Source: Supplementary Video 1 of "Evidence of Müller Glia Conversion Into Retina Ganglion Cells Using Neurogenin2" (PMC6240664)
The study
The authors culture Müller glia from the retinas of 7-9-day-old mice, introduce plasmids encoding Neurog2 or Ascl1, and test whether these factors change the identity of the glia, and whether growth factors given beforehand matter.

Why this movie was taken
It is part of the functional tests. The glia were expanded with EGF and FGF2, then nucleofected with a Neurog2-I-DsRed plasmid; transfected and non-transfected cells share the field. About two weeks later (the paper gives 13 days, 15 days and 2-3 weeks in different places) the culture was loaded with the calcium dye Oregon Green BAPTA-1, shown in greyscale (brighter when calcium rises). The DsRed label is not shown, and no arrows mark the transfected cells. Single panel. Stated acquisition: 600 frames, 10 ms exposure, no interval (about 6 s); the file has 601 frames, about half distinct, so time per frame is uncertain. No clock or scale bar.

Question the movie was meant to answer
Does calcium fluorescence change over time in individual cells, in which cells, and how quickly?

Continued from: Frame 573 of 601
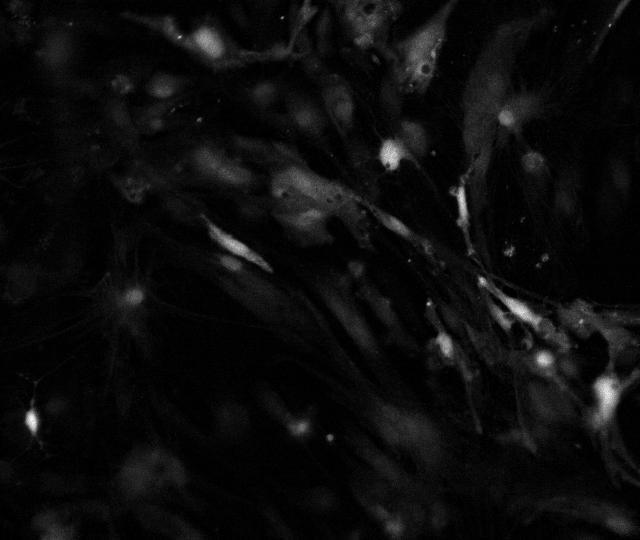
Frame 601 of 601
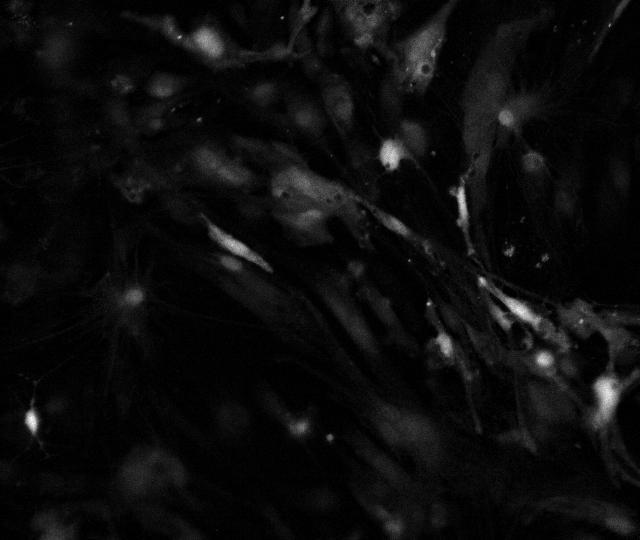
The compact cell ends the movie still recovering, without a third event. Its long process, upper process and shoulder all continue to fade, and the long process has lost about four fifths of its rise, while the soma has declined only slightly and remains about 20% above its starting Oregon Green BAPTA-1 level. Branches thus clear between events, but the cell body accumulates calcium signal.

At the stated rate, about 0.7 seconds have passed since the second rise, less than the one-second gap between the two events, so this silence cannot show whether firing is regular. Meanwhile the cytoplasm around the large vacuole of the broad cell gains about 3-4%, another slow signal.

Over the whole movie, only this cell shows abrupt calcium steps, as expected of neuron-like excitability. Several other cells, including flat ones, show smooth slow changes; the spindle bodies, large bright cell and small branched cell stay steady. Linking the fast activity to Neurog2 would need the DsRed image, and proving action potentials would need a voltage recording or sodium-channel block.

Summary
Müller glia share this culture with cells given Neurog2, a proneural factor that can switch on neuronal genes. In an excitable cell, a voltage event would open calcium channels briefly, and pumps, exchangers and stores would then remove the calcium. Times below assume 10 ms per frame, which is uncertain.

Two kinds of calcium signal appear. One compact cell fires twice: its soma and several processes jump together within 20 ms or less, just before frames 433 and 533, after about 4.3 seconds without a step. The soma rises about 14%, then another 8%. The processes lose most of each rise within about 0.7 seconds, but the soma recovers only slightly, so the second event stacks on the first and the soma ends about 20% above its start. No third event follows by frame 601.

Other cells change slowly and smoothly, at different times: two neighbouring round somata and the flat cell around one of them (frames 1-400), a thin process of another flat cell (about 190-300), the end of a vacuolated cell and a smooth flat cell (peaks near 430). The bright spindle bodies, the large bright cell and the small branched cell stay within a per cent or two.

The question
Calcium fluorescence does change in individual cells, on two time scales. Fast steps occur only in the compact soma with thin processes beside a paler neighbour; its processes decay over roughly 0.6-0.7 seconds and its soma over seconds. Slow changes of about 5-35% occur in several other cells, including flat ones, rising over about half a second to two seconds, with opposite directions in touching cells, so focus or lamp drift cannot explain them. Fast, step-like signals fit neuron-like excitability and slow ones fit glia, but voltage was not recorded and cell identity is not shown. Exact speeds are uncertain because only about half the frames are distinct. Without DsRed, the movie cannot show whether the firing cell received Neurog2.

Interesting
First, the soma accumulates while the branches reset. By 0.7-0.8 seconds after the first event the shoulder and long process had lost about two thirds of their rise, the soma about a quarter and its centre almost nothing. Small surface-to-volume ratio, the nucleus and tightly binding dye could each contribute. I am confident of the pattern, not the cause. A lower-affinity dye and a nuclear marker would help.

Second, a slow somatic climb precedes both jumps, a few tens of milliseconds before the first and about 0.2 seconds before the second. It could be calcium entering during depolarisation toward threshold; slow depolarisation between spikes drives pacemaking in midbrain dopamine neurons (PMC8456572). It is not evident in the fast events of the companion movie of glia without growth factors, though that signal is noisier. Confidence is moderate for the climb and low for pacemaking. Patch clamp with synaptic and calcium-channel blockers would test it.

Third, slow signals run out of phase in touching round somata. They may be independent, or one may follow the other after a delay. Müller glial transients in the developing retina last about 3-5 s (PMC4566075), so some of these look quick, and the true frame interval may be longer than stated. Confidence is moderate. Timed recordings over minutes, with store depletion and gap-junction or ATP-receptor block, would help.

